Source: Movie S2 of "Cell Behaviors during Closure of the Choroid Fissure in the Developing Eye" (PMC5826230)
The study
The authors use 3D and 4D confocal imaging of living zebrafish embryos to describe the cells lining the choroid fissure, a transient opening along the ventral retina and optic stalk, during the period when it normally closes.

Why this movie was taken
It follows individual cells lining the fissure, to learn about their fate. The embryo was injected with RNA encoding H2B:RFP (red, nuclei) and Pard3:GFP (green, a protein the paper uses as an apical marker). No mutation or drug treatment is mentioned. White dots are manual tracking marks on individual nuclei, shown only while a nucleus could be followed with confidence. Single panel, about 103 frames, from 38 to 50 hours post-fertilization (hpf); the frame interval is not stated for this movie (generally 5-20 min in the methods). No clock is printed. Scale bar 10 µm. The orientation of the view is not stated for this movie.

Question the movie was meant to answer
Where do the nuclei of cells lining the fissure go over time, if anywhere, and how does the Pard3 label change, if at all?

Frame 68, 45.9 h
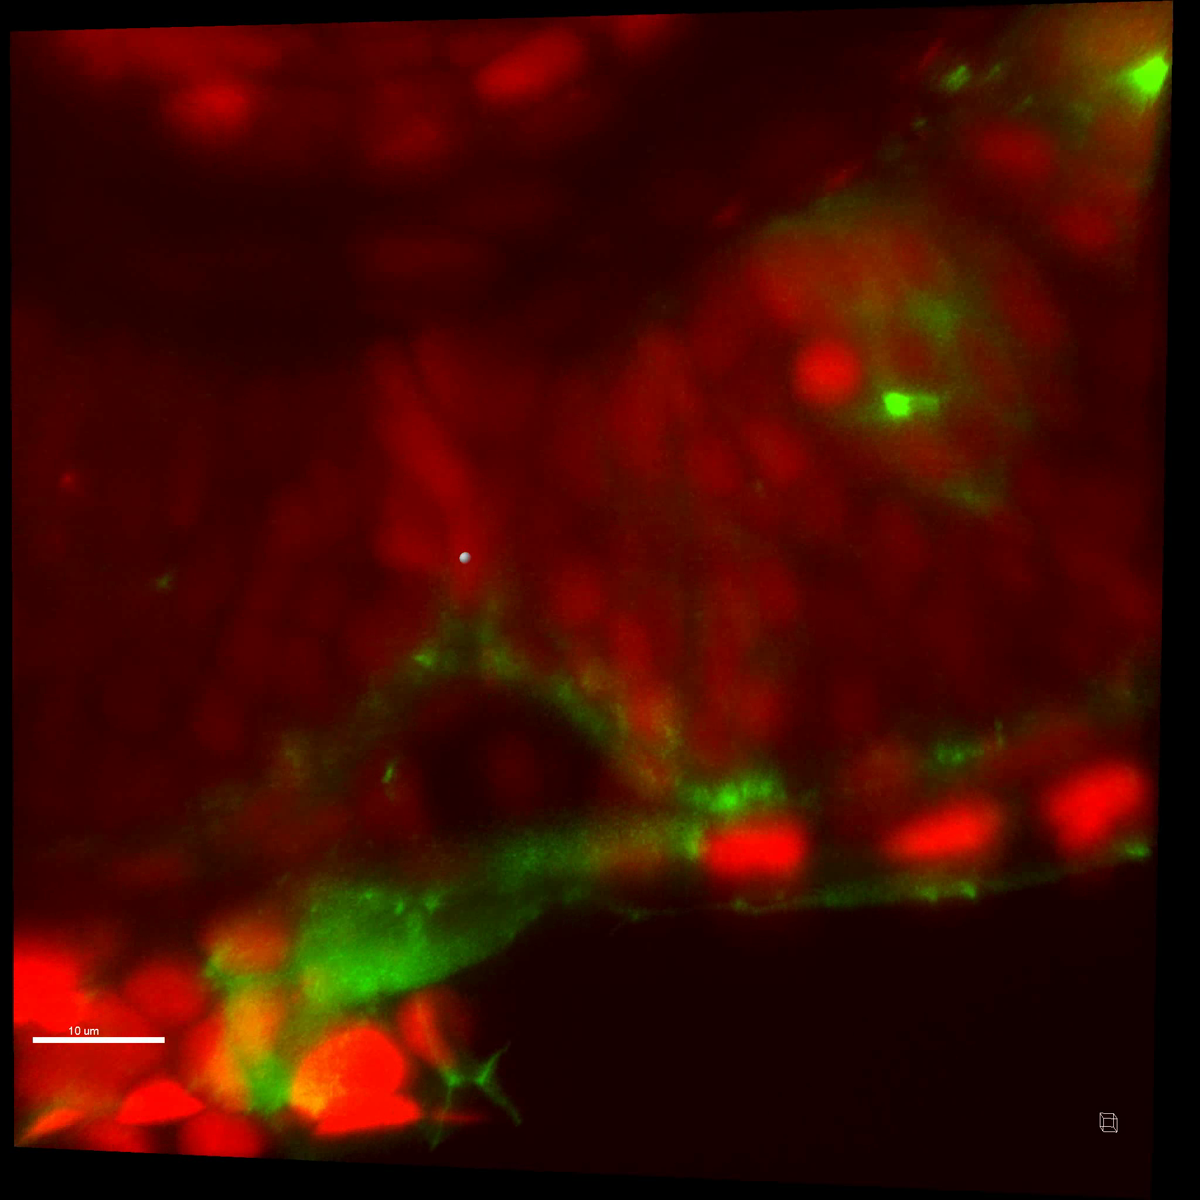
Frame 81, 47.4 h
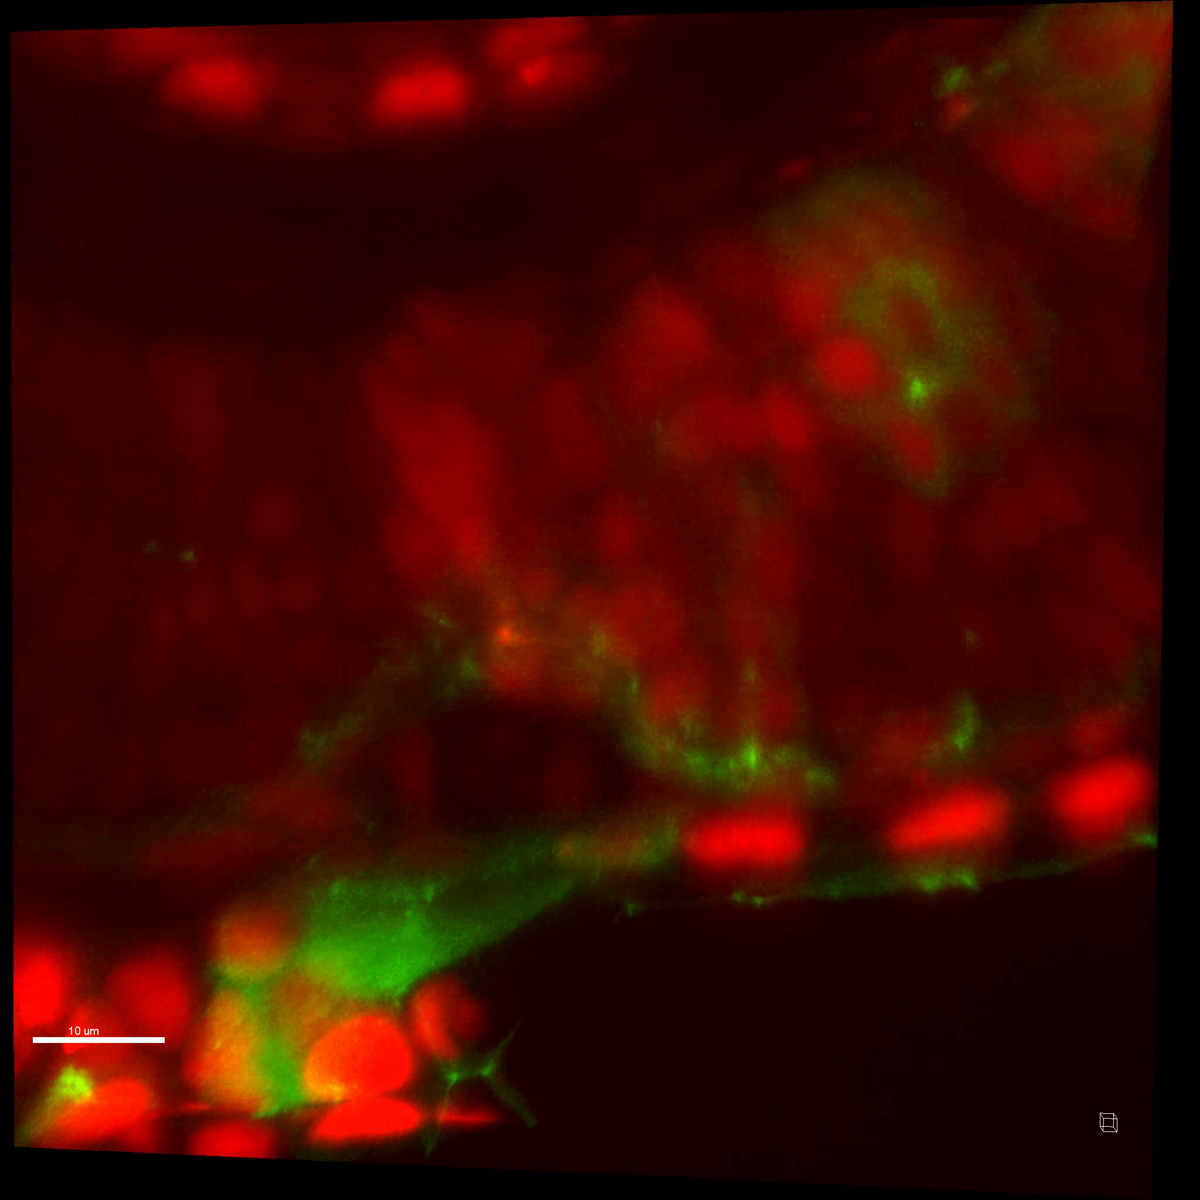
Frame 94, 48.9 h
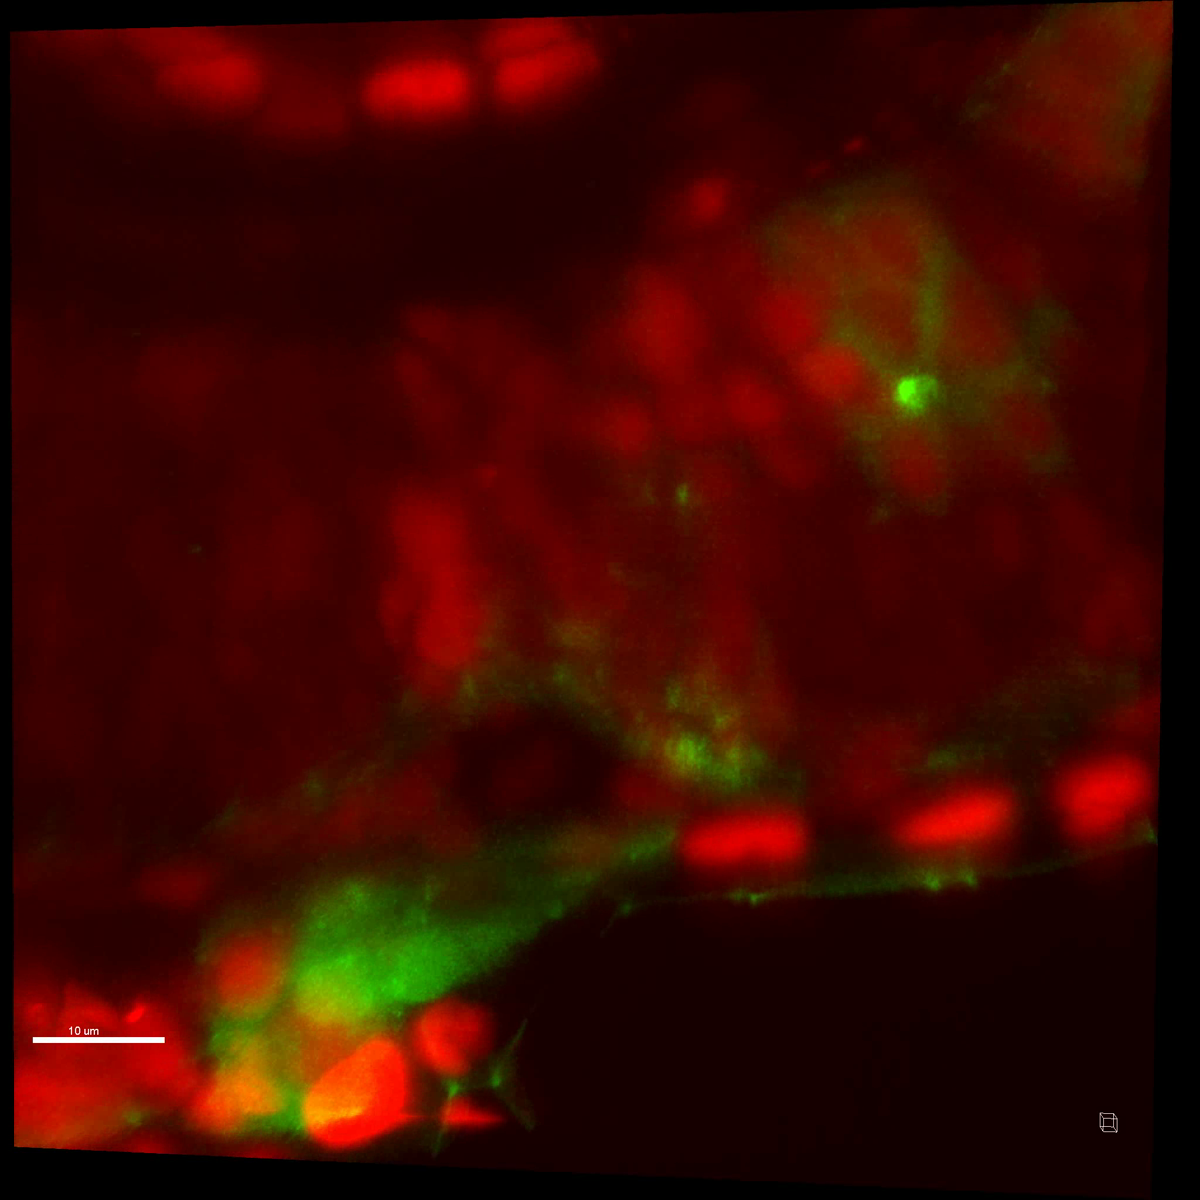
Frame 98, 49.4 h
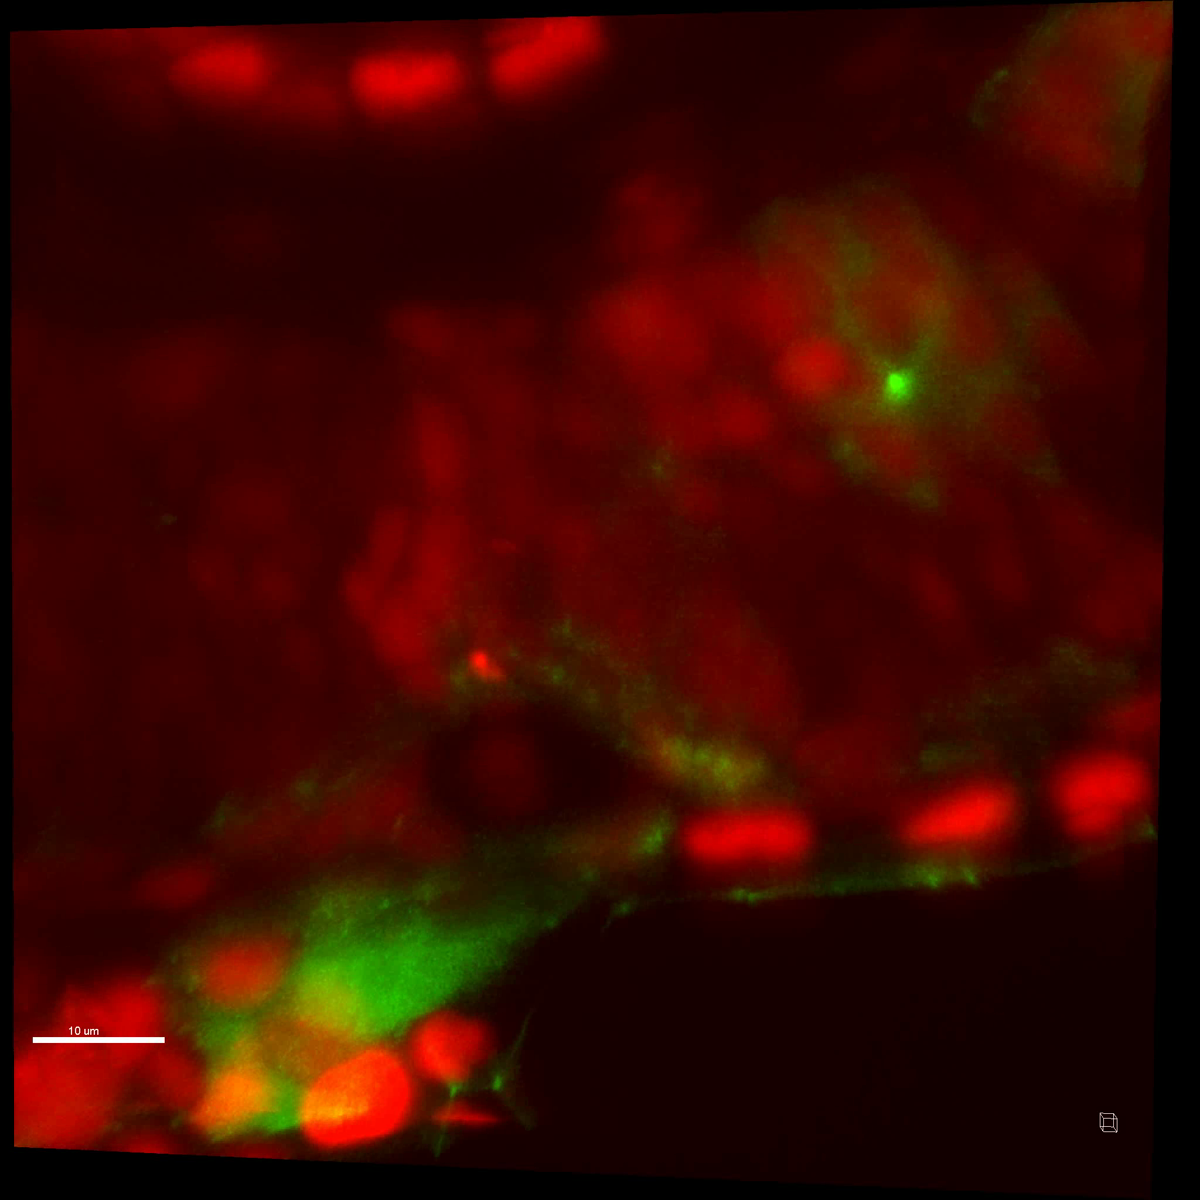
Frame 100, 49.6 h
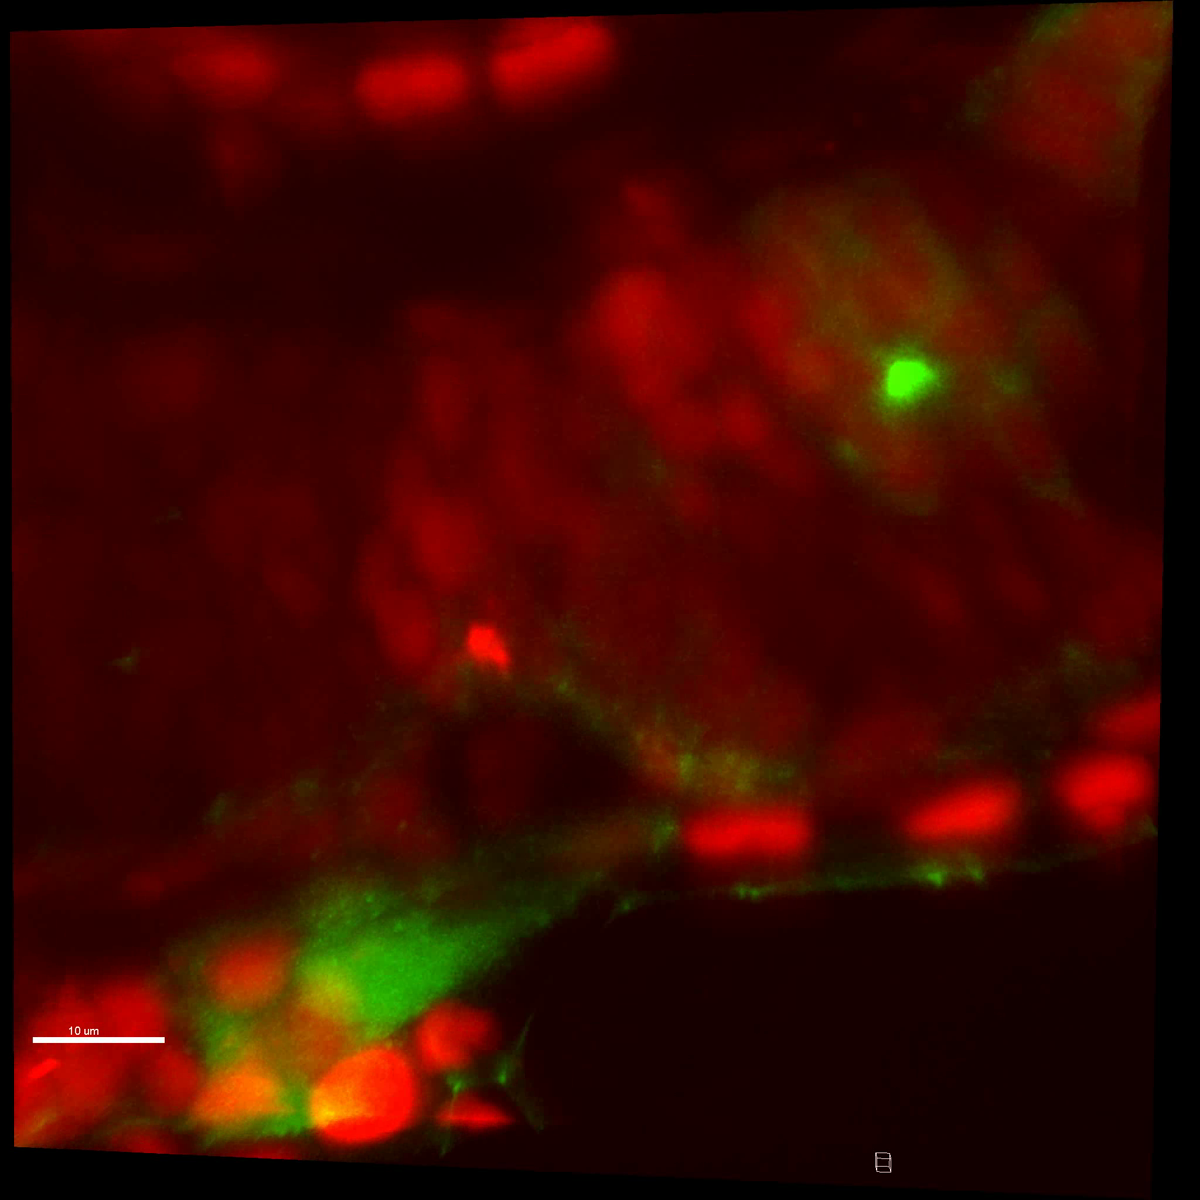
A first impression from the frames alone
Pard3 spots seem to leave the apical line at two places and move basally through the retina. Frames: at 47.2-47.4 h thin Pard3 streaks rise from two separate apical patches, the bright patch over the skin nucleus nearest the fissure and the smaller patch farther along. An isolated spot above the first patch is then roughly 6 µm from the apical line at 47.4 h, 10 µm at 47.5 h, 15 µm at 47.9 h and 18 µm at 48.2 h. The second patch also has a detached spot by 47.4-47.5 h; its later identity is less sure. Knowledge: newborn retinal neurons withdraw an apical process, and Par-complex proteins can mark its tip. Inference: neurons beside the closing fissure may be releasing their apical attachments while the lips join. That would make neuronal differentiation, not only fusion, a contributor to the Pard3 remodelling. The notes do not mention these spots. Linking them between frames is by eye, and depth change could mimic movement.

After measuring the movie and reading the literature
Pard3 dots move inward near eye fissure
Near the closing seam of one zebrafish eye, four bright dots of the polarity protein Pard3 left the outer retinal surface and travelled inward, most likely riding on processes that newborn neurons normally withdraw; one of the four did so while the seam was still wide open.

The retina at this stage is an epithelium whose cells hang from the outer (apical) surface, where Pard3:GFP gathers. A cell becoming a neuron lets go of that surface and draws its apical process inward. Are dots leaving the Pard3 line that event, and does it belong to fissure closure?

What cannot be tested comes first. There is no membrane label, neuron reporter or z-stack, and only one embryo, so process, cell type and any rate near versus far from the fissure stay inferred or unknown.

The dots are real. I followed four releases in one lip, and 4 of 4 run inward. The one nearest the fissure rises as a bump, stretches, separates and moves about 16 µm further by frame 91. Its distances agree with the first reader's. The second patch sheds two dots in turn, at frames 79-85 and 84-93. Local tissue shift is at most 1.4 µm along the first dot's path. Automatic linking finds four inward tracks over 10 µm and none outward in this lip, and shuffled frame order almost never gives one. Two short tracks of 18 went outward. The other side of the retina holds a much slower inward dot, so it is not a clean control.

The best explanation is withdrawal of apical processes by newborn neurons. It fits the radial one-way path and the stop partway in. Resting beside a nucleus was seen in 1 of 4. It also matches what was published with this kind of probe: Par3-GFP granules moving inward on retracting process tips of zebrafish ganglion cells (PMC1636330). An aggregate carried within an attached cell is not excluded.

A role in fissure closure is untested, and the evidence leans against it. One of the 4 releases happens at about 38.2-39.2 h, when marked nuclei on the two lips are 15.7 µm apart. Origins lie about 24-38 µm from the lip or seam. In its favour, three releases cluster in about 1.7 h, and the second patch lost about a quarter of its signal as its second dot left while the skin line held steady; the first patch did not change. So release can accompany local Pard3 loss, but that patch is not the fissure seam.

In the text and figure examined, the source paper does not mention the dots. This is an unreported detail of the movie but a known behaviour. Its use is a caution: some moving Pard3 signal near the fissure is probably ordinary neurogenesis. A membrane label with atoh7 or ptf1a reporters would settle it.

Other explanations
1. Depth change or separate stationary objects mimicking movement (5%). For: no z data, and brightness varies along tracks. Against: intermediate positions, one direction, shuffle control near 0.
2. Tissue drift (<1%): a tenth of the path or less.
3. Free Pard3 aggregate carried inside a cell that keeps apical contact (10%). For: RNA overexpression, no membrane label, 3 of 4 without an identified soma. Against: streak and pinch-off, one-way trips, published tip colocalisation. Not excluded.
4. Division, dying-cell debris or an engulfing cell (2%): no accompanying nucleus was noticed; not measured.
Separate question, not exclusive with the above: fissure-specific release (about 15%).

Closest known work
PMC1636330 (Zolessi 2006; text opened; its Fig. 6 caption read, image not viewed): same species, tissue and kind of probe. Par3-GFP granules move apical to basal, stop partway and colocalise with retracting tips of ath5:gap-rfp ganglion cells; Fig. 6a shows two dots from neighbouring cells. Differs: from 32 hpf, not described as beside the fissure, and it has the cell label missing here. Left as new: only the place (24-38 µm from the fissure) and age (38-49 hpf).
PMC4823885 (passages): apical process retraction in zebrafish ganglion-cell neuroblasts, cilium marker.
PMC4529032 (passages): inhibitory neurons retract apical processes, movies from about 45 hpf.
PMC7215994 (passages): live fissure fusion with N-cadherin; apical domains reorient and connect; no spot release in the passages read.

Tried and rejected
Drift (too small). False linking (time-shuffle; off-tissue boxes). Bleaching: mean green falls slowly over f79-91 and cannot move a spot. Video1 repeat: not resolvable. The left-retina box fails as a clean negative control, since it holds a slow inward spot. My earlier claim that both patches stay bright after release was measured and dropped: patch 1 holds, patch 2 dims, and the early patch goes 28.4 to 23.9 over f3-5.

